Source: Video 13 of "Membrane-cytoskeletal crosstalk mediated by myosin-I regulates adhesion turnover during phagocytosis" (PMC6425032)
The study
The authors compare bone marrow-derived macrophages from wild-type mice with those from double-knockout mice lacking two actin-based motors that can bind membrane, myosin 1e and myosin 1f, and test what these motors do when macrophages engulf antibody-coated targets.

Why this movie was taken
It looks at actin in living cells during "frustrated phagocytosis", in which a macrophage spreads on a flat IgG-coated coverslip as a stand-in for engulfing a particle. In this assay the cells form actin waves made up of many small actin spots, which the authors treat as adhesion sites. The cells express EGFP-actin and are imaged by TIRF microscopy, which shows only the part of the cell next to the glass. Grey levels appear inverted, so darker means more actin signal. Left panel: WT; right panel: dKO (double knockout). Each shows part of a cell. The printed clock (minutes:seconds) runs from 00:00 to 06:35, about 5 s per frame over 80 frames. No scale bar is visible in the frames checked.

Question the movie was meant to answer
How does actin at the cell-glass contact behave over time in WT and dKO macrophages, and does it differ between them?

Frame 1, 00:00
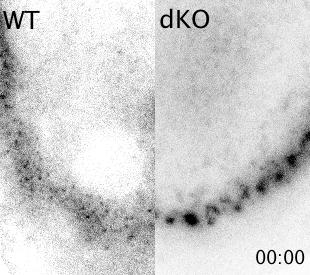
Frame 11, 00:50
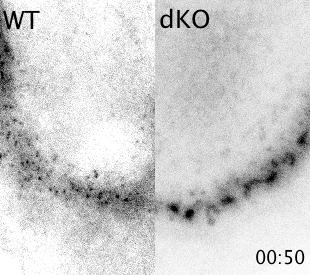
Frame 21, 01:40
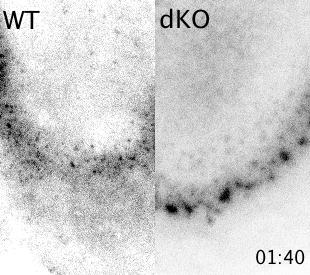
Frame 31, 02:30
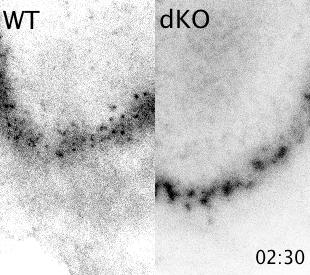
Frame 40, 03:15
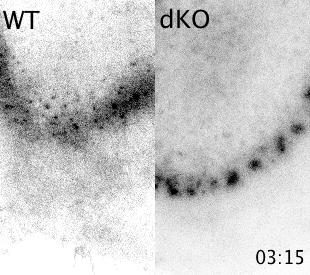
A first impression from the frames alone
Bead-like regular spacing of dKO actin is repeatedly lost and rebuilt. Seen: the flank actin forms a single file of near-evenly spaced clumps at 00:00-00:20, merges into uneven strands by about 00:45-02:30, returns to separated beads at 03:10-03:45, and forms an even row again at 05:25-05:45. The individual clumps have changed. Inference: a preferred spacing seems to belong to the arc rather than to fixed substrate sites, as expected from a pattern-forming instability or a strand under tension breaking into beads. The WT band does not resolve into an obvious single row.

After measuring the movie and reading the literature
Mutant macrophage actin beads merge, split and re-space
In one macrophage lacking two motor proteins, a single-file row of actin clumps merges and separates again, more evenly than chance because clumps seem to keep a minimum distance, but the spacing differs between episodes and no preferred spacing is shown.

The strongest form of the claim, one preferred spacing belonging to the arc, met one of its own conditions for refutation: the spacing differs when beads return. Whether arc or glass sets the positions, and whether tension or an instability is the cause, cannot be tested here.

Macrophages spreading on IgG form an arc of actin adhesion sites, which in the double knockout are large clumps. In the one dKO cell of this movie, a single file is present at the start, merges by about frame 8, separates around 36-46 and is an even row again at 66-70. Spacing goes from about 2.4 to 3.0-3.9 and back to 2.5 um. Clumps are not all replaced between episodes: of 7 at frame 3, 2 were still tracked at 41 and none at 68.

The evenness exceeds chance. Median gap CV is 0.15 against 0.23-0.28 in random fields (p 0.000-0.093). Taking about seven independent snapshots, placement that only forbids overlap of the visible clumps is rejected for two of three starting points, while a minimum distance of 2.2 um accounts for it. The one WT band was no more even than chance.

Other dKO cells agree in part. The Movie 14 ring is modestly more even than chance and fits a 1.8 um minimum distance. The whole Movie 16 ring shows no order; its left arc, chosen afterwards, does. In Movie 14 the clump count follows circumference, but simulated rings with a fixed number of clumps of the measured width look the same to this pipeline; with narrower clumps they do not. That evidence is therefore weak rather than void.

The best account is modest: long-lived wide clumps in a narrow arc fuse, split, appear and vanish, keeping some minimum distance slightly larger than their width. What keeps them apart is untested. A preferred spacing is not excluded but not required.

The source paper reports fusion and fission for this movie and shows the rows in Figs 6a and 7g, without analysing spacing. Even podosome rings with constant spacing, and a reaction-diffusion model, are published (PMC9560619). What remains is a new case of a known kind: above-chance evenness of enlarged clumps in a moving knockout arc, from one clear repeat and one divided. Raw rings from many cells, followed through expansion and contraction at higher resolution, would settle it.

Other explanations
1. Pattern-forming instability with a preferred spacing of the arc (about 0.17). For: evenness beyond clump-width exclusion; Movie 14 peak count follows circumference (log-log slope 1.1, r 0.97) at about 3.0 um over 66-137 um. Against: that constancy is weak evidence. Simulated rings with a CONSERVED 46 beads give the same apparent spacing at the measured bead width (sigma 4.7 px: 25.0, 23.3, 24.8 px as the ring shrinks). But this depends on width: at sigma 3 px spacing falls 22.5 to 16.3, at 4 px 23.6 to 21.2, so narrower beads would make the constancy informative. Flank spacing changes; Movie 16 is divided.
2. Strand under tension breaking into beads (about 0.05). Not measured in this movie. The paper's bulk data show lower tension in dKO cells (Fig 7a,b), which neither tests nor requires it.
3. Chance evenness picked by eye from 4-5 beads (about 0.1). For: about seven independent snapshots; one starting point gave p up to 0.19; Movie 16 whole ring negative. Against: checks otherwise.
4. Fixed substrate sites: untestable.
5. Optics or display: unlikely; clump width about 1.4 um, no frame repeats.

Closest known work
Nearest opened: PMC9560619. Podosome rosettes in frustrated phagocytosis on IgG disks; its model predicts constant spot spacing, with 8.1 podosomes on 1.75 um radius disks and 23.4 on 5 um disks (my arithmetic: about 1.35 um). Same: evenly placed actin spots on a ring, number scaling with ring size. Differs: imposed patterns, static, no Myo1e/f knockout described in the passages read. Left as new: above-chance evenness of enlarged clumps in a freely moving dKO arc, with spacing that varies.
PMC6425032 (source, opened): same cells, fusion and fission, no spacing analysis.
PMC9329332 (opened): regular podosome arrays round IgG disks; imposed geometry.
PMC13142426 (opened): Myo1e/f dKO RAW cells, fewer teeth, more pronounced rosettes; no spacing measurement in the passages read.
PMC8585483 (opened): about 10 teeth per cup, coordinated movement; no dKO spacing in the passages read.
Abstracts only: PMC5062568, PMC10202956 (podosome cluster dynamics), PMC5765046 (rosette fission).

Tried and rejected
Per-frame autocorrelation: mostly no better than null, low power. Constant spacing in Movie 14 as proof of a wavelength: rejected, since conserved-number rings of the measured width mimic it, though narrower ones do not. Single-frame CV tests in Movie 14: mixed. Exclusion by visible clump width alone: rejected on most tests. Substrate-site reuse: untestable. Printed times of Fig 6a seem by eye not to match Movie 13; not measured, not used.

